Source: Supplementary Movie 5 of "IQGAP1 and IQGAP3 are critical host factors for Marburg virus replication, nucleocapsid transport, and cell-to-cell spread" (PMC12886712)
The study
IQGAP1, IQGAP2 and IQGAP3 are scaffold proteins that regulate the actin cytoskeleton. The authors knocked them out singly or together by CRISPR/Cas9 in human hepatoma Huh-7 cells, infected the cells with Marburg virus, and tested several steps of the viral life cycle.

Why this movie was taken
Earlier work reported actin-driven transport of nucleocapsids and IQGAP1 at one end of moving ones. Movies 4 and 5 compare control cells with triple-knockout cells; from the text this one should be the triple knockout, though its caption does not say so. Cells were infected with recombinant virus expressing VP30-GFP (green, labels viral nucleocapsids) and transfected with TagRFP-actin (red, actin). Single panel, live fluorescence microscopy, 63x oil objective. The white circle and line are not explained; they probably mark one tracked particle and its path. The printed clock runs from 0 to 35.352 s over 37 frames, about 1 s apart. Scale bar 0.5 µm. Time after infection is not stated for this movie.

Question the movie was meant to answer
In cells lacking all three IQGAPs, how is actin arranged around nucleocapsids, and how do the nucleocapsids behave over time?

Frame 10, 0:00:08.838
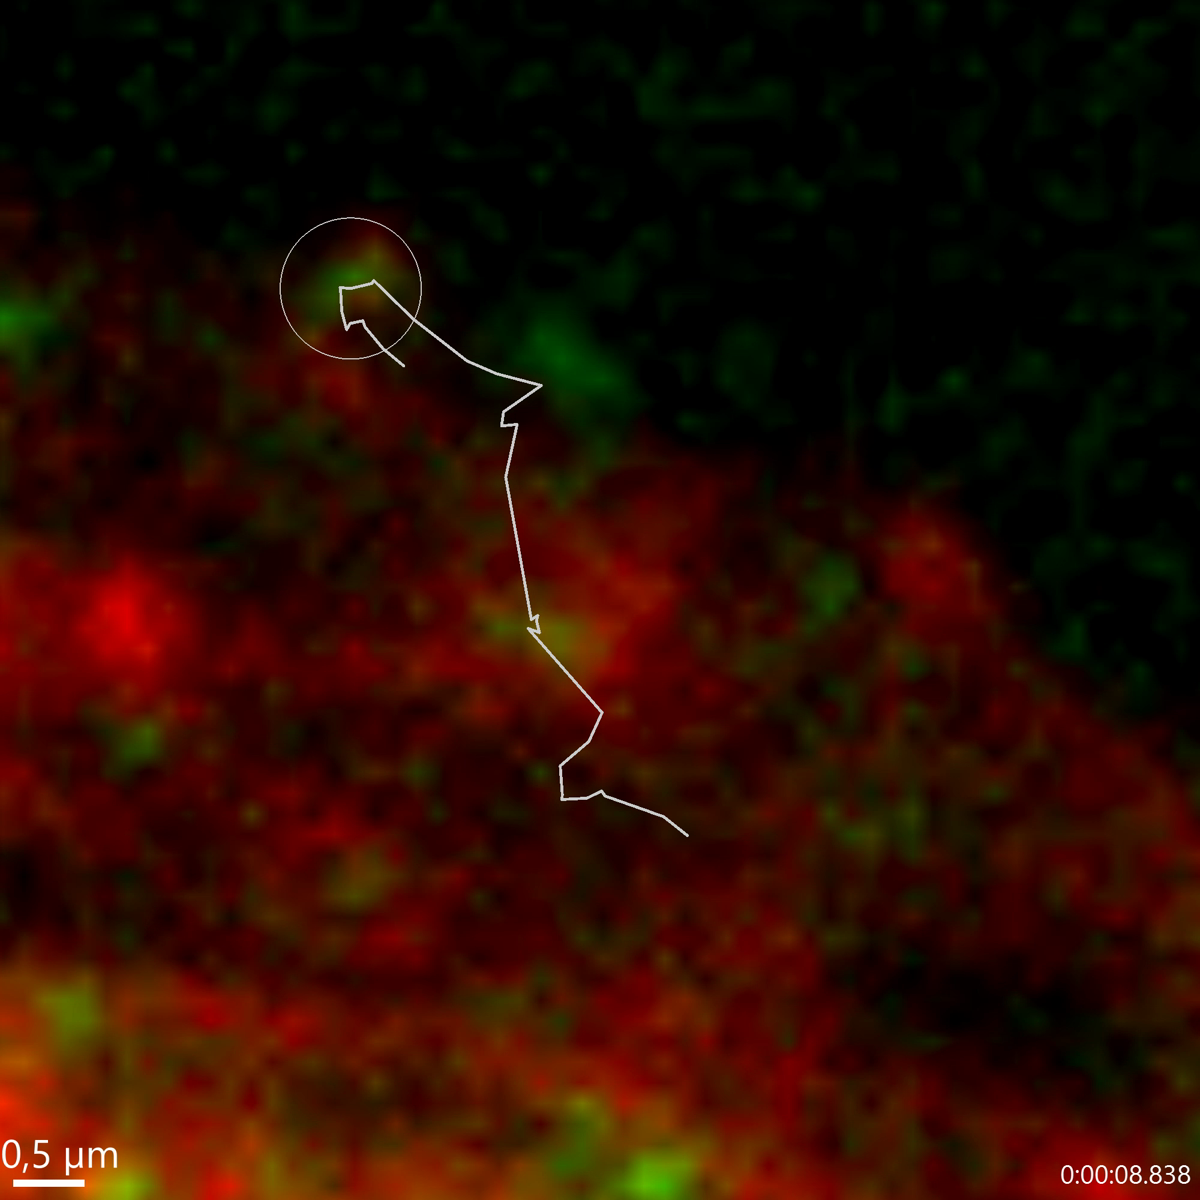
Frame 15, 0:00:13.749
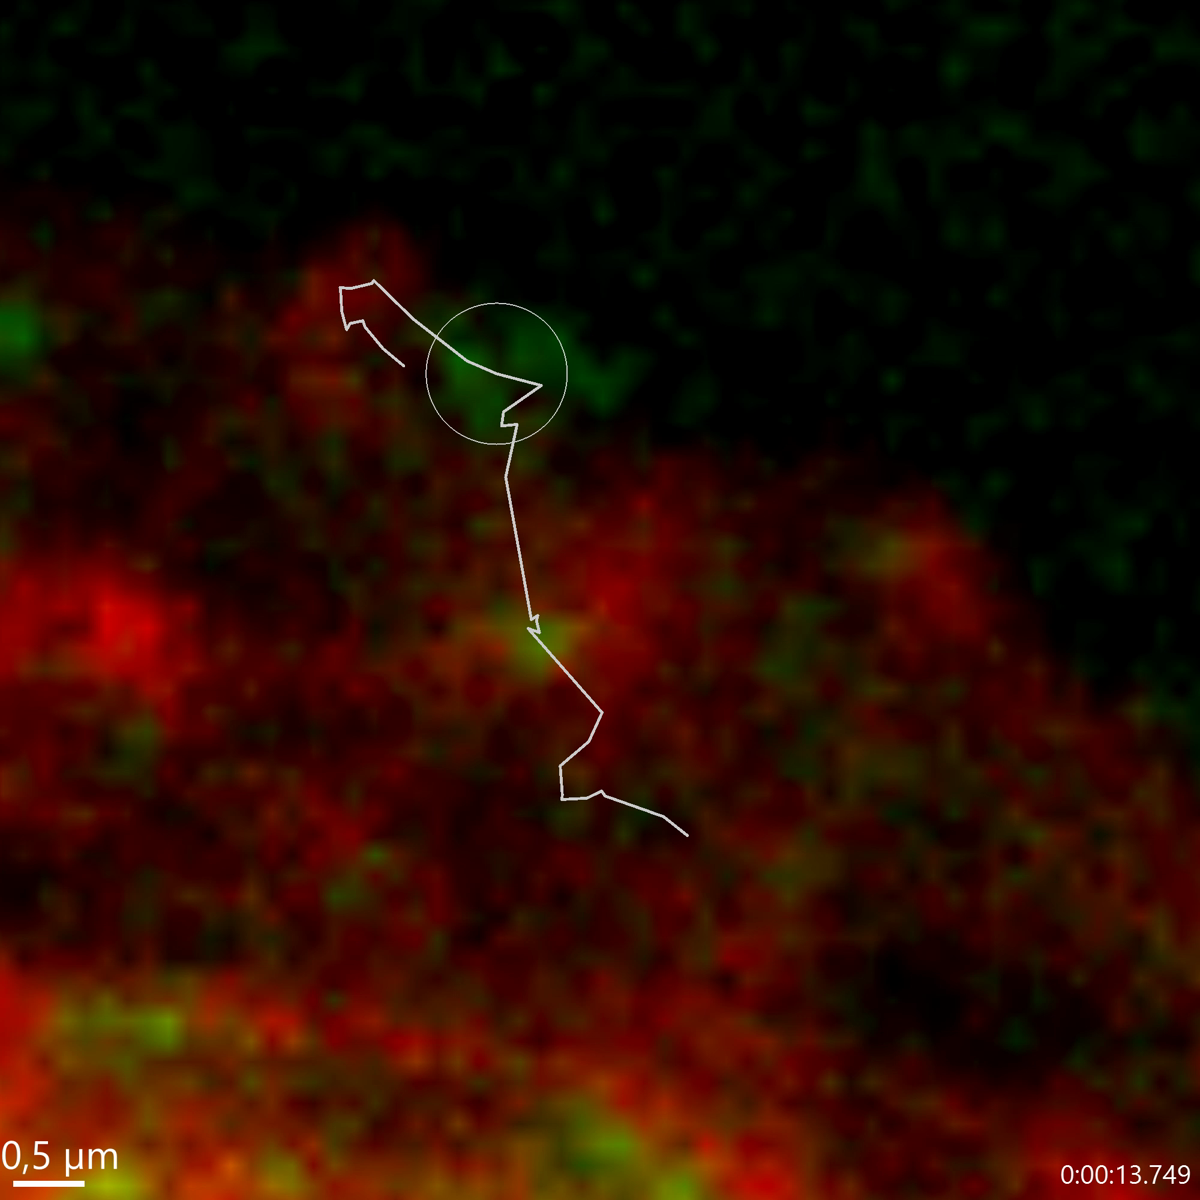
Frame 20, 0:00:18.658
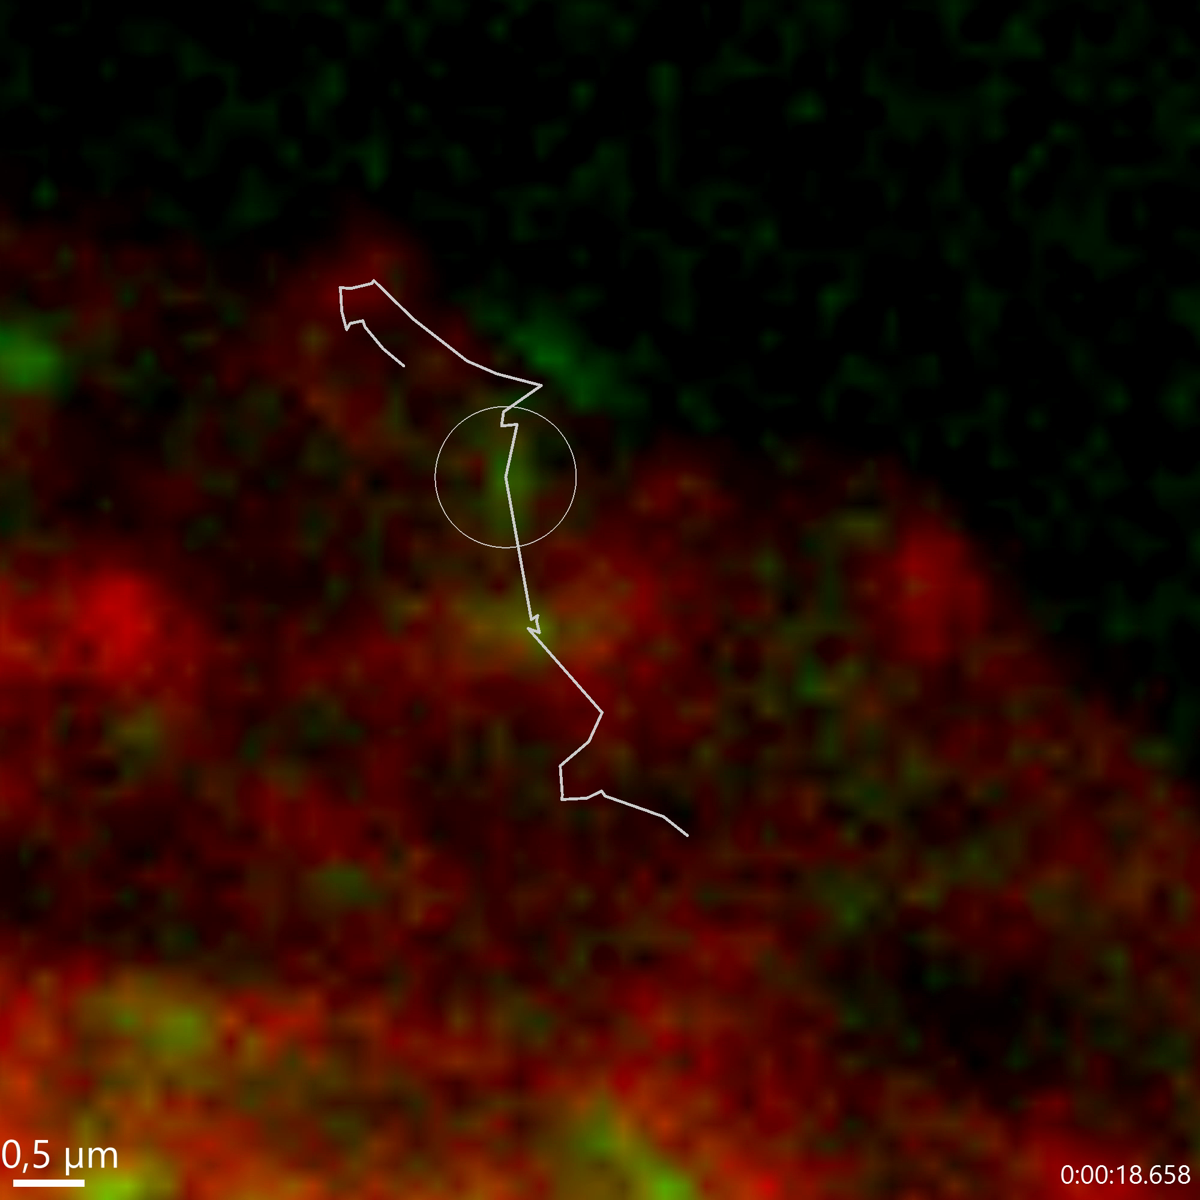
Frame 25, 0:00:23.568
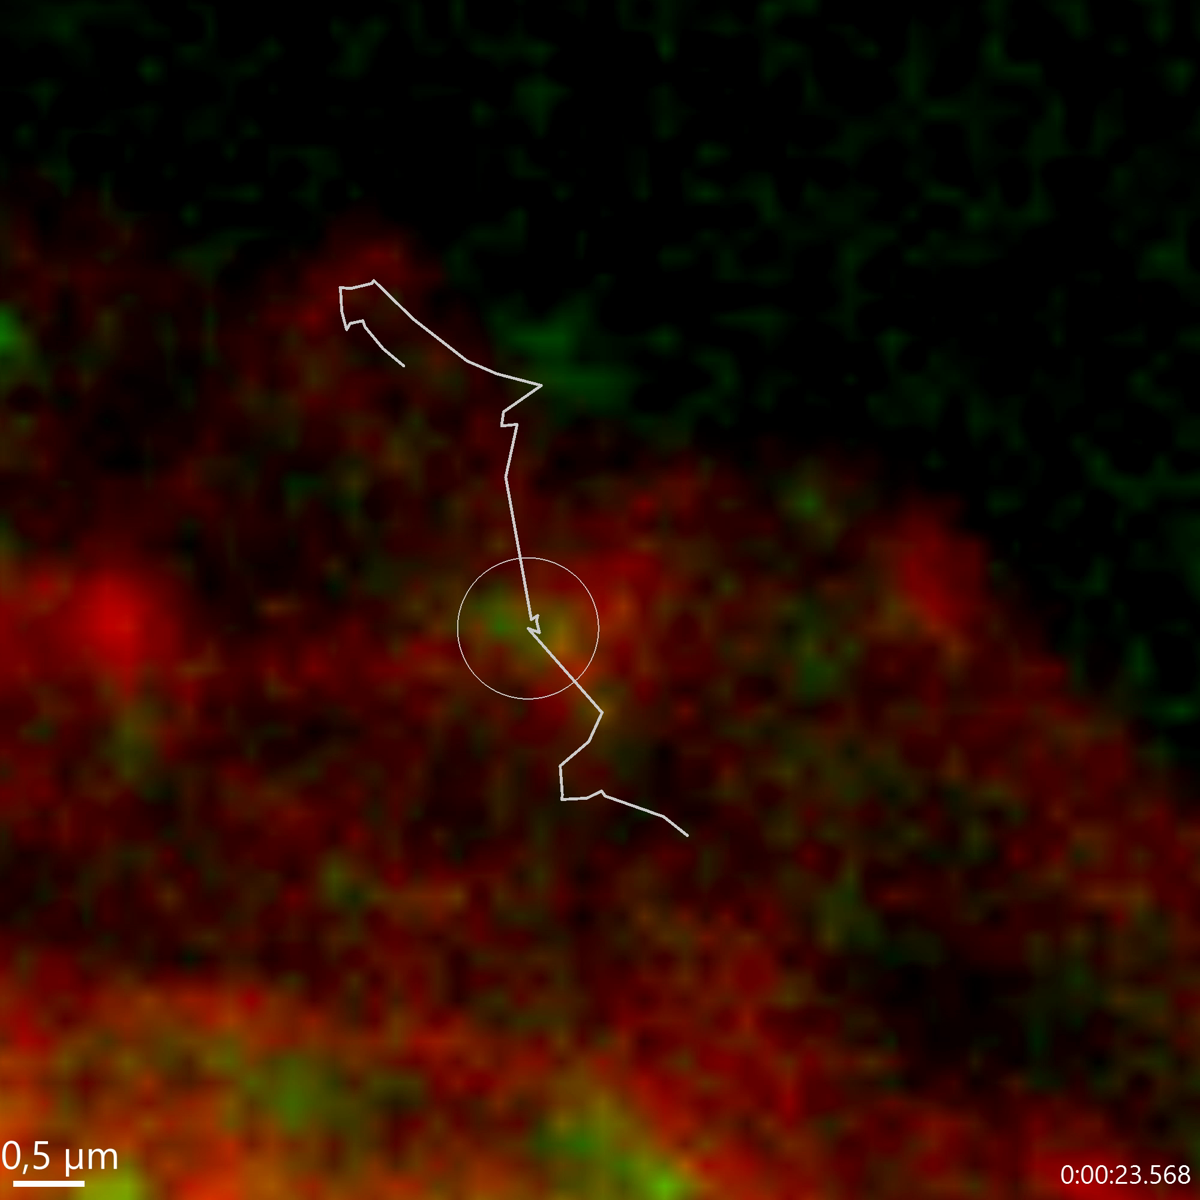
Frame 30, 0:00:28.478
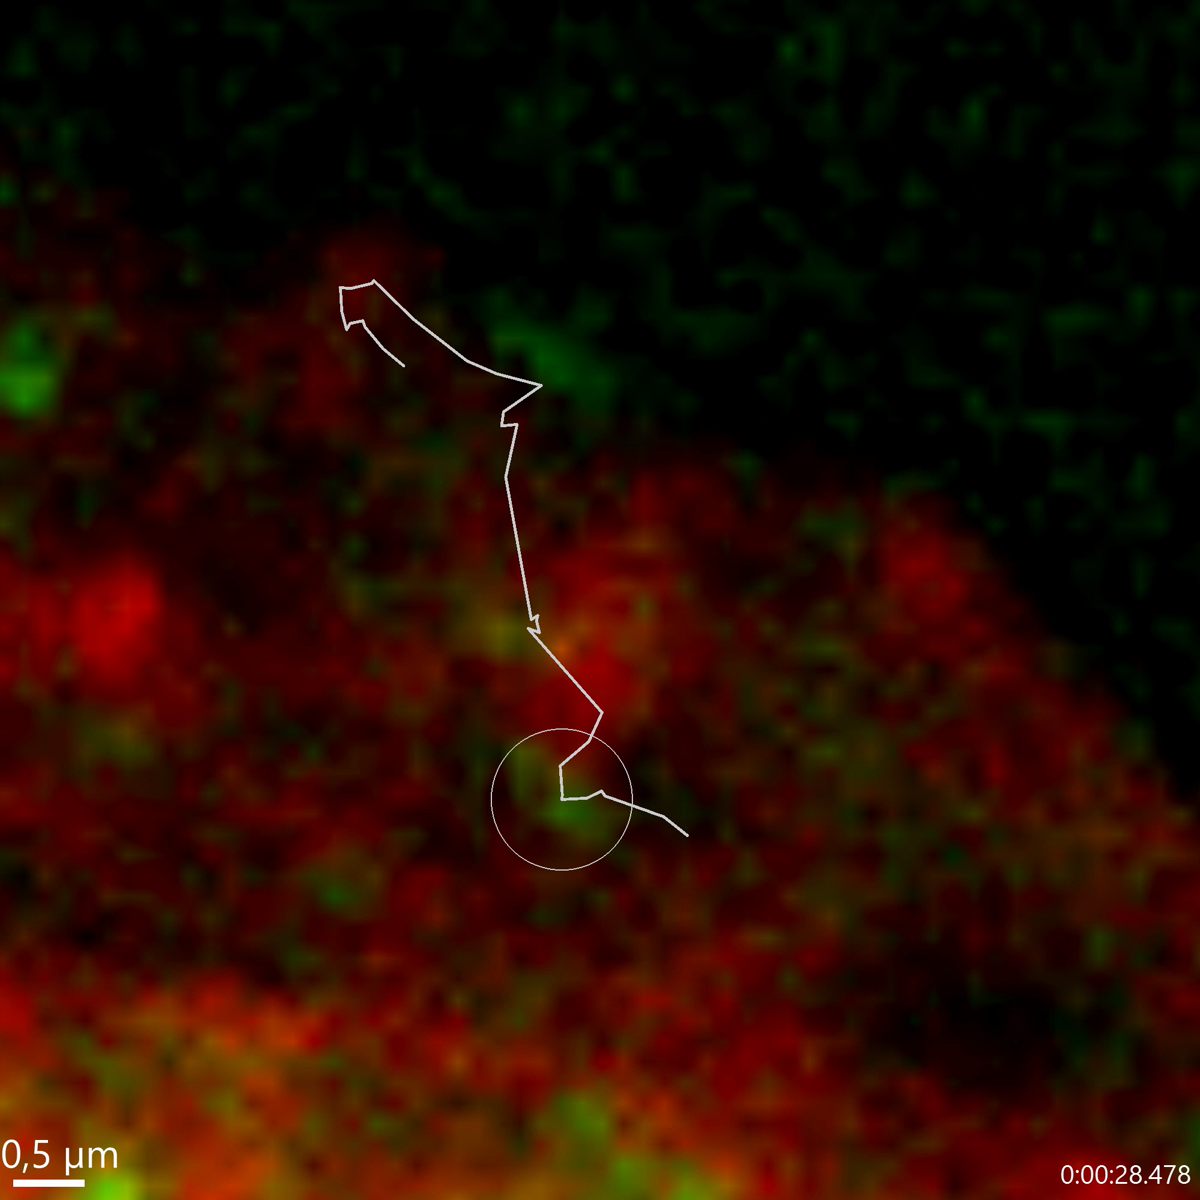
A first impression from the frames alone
Actin wake peaks well behind the nucleocapsid and builds up after it has left, unlike a classical comet tail. TagRFP-actin thickens at places the rod has already left: the bulge around frames 9-15, then the track inward from the central patch around frames 28-37. Actin touching the rod stays sparse. The notes put the excess at about 1 µm behind, with a delay of several seconds. In classical comet tails, as on Listeria, actin is densest at the pushed surface and decays backward. A delayed, offset maximum suggests either that passage triggers slow actin assembly or cortical repair, or that the pushing filaments are too few to see and later branch or bundle. If this is the triple knockout, loss of IQGAP crosslinking might give such a loose wake, but one particle cannot show that.

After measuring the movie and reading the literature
Virus rod leaves an ordinary actin tail
Actin builds up just behind all three tracked Marburg virus rods in two movies, and most of the apparent delay is the time the rod's own length takes to clear each spot, so this looks like the actin tail the authors already describe.

What cannot be tested comes first. There is no inhibitor, no genotype label, only three tracked particles in two movies, and frames 1 s apart. Whether this actin pushes the rod, and any delay below about a second, stay open.

A Marburg nucleocapsid is a rod nearly 1 µm long, thought to be driven by actin. The first reader saw actin thicken where the rod had already been, about 1 µm behind and seconds late, and argued that this is unlike a comet tail.

The rise is real. Actin along the track is flat before the rod arrives and about 20 grey levels higher afterwards; none of 3000 random paths did as well. Moving the path 0.7 µm sideways removes it, and static green spots show no rise. Movie 4, from the text the control of the pair, shows a wake behind 2 of 2 tracked particles, so 3 of 3 in all.

The interpretation does not hold. The circle marks the rod's centre; the rear lies 0.3-0.45 µm behind. In the inner stretch the excess is zero ahead, rises at the rear end, peaks 0.6-0.8 µm behind the centre and fades by 2 µm. At 0.1-0.2 µm/s the rear needs 2-4 s to clear a spot, so a tail made instantly at the rear looks late. A simulated one, sampled identically, has half-rise times of 1.5-3.4 s.

I compared that model with a 3 s delay counted from the centre, in five stretches. The rear-end model was clearly better in three, better but not decisively in a fourth, and tied in the edge bulge. Several results speak against a fully delay-free tail. In Movie 4 an added 1-2 s fits equally well. Bulge and edge fitted together favoured a 2-3 s delay. Their peaks lie farther back than simulated. The trend of longer delay in slower stretches rests on five values (p = 0.054). So a short extra delay is possible; a slow assembly response is not needed.

A special wake due to IQGAP loss is not supported, since Movie 4 has one too, but strength was not compared.

The paper already says that actin tails form in triple-knockout cells with no apparent difference from control, citing these movies. I found no profile in the passages, Figs 1, 2 and 4, Table 3 or S1-S3. Rear-end, Arp2/3-dependent tails are known for Ebola nucleocapsid-like structures. In baculovirus tails actin at the virus is only 0.15 of its maximum, so a set-back maximum is no contrast with classical tails. What is left as new is a three-particle profile of an ordinary tail.

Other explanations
1. Rear-end tail plus a real short delay of 1-2 s (about 0.12). Fits Movie 4 equally; fits worse in edge (0.658 and 0.575 against 0.682) and inner (0.536 and 0.449 against 0.619). Sequential channels could add up to one frame (0.98 s).
2. Passage triggers slow assembly or cortical repair over 3 s or more (about 0.04). Tied in the bulge only; clearly worse in 3 of 5 stretches.
3. Loose wake caused by IQGAP loss (about 0.02). Movie 4, the text's control of the pair, shows the same wake in 2 of 2 particles. Genotype is not stated in either movie, so a difference in strength is untested.
4. Independent cortical fluctuation (about 0.02 for all, more for the bulge alone). Against: 0 of 3000 random paths here, p = 0.015 and 0.0025 in Movie 4, narrow sideways profile in 3 of 3, though Movie 4 particle 0 is shifted to one side (25.8 at 0.4 µm, 21.3 on track). Random paths were not matched to the cell edge.
5. Drift, bleaching, flicker, bleed-through (under 0.01). Drift below 1 px, bleaching runs downward, excess is offset from green.
6. Identity error at the static green spot, frames 21-25: circle jumps 1 µm between f20 and f21. Spot green goes from about 250 to 400 and back: one rod joining and leaving is plausible, unproven. Each side has its own wake.

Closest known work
Nearest: PMC12886712 (source; passages opened): actin tails in these same two movies, stated qualitatively. Left as new: only a distance/time profile for three particles, which is ordinary.
PMC7407605 (passages opened): Ebola nucleocapsid-like structures with LifeAct; pulsative tails at the rear end in about 80% of directed tracks, abolished by CK666. Same polarity; different virus and marker; no lag profile in the passages read.
PMC4199773 (passages opened): Marburg, IQGAP1 contrail at the rear of migrating nucleocapsids. Same virus; IQGAP1 rather than actin.
PMC3891563 (passages opened): baculovirus comet tails; GFP-actin at the virus position is 0.15 of its maximum. So an accepted comet tail also has its maximum behind the particle. Different virus, faster.
PMC6923871, PMC12607913, PMC12428937: search summaries only.

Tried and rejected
Drift, flicker, bleaching and overlay artefacts. Random, mirrored, moved, time-shifted and time-reversed paths; sideways paths and static green spots. A delay of 3 s or more as a general rule: worse in 3 of 5 stretches, undecided in 2. Wake specific to the knockout: present in Movie 4. Earlier wording that fits in Movie 4 favour no delay is withdrawn: they do not separate 0 from 1-2 s. Tail strength between genotypes was not compared (three particles, unknown display scaling). IQGAP3 lag in Movie 3 viewed, not measured. A check was an empty test.

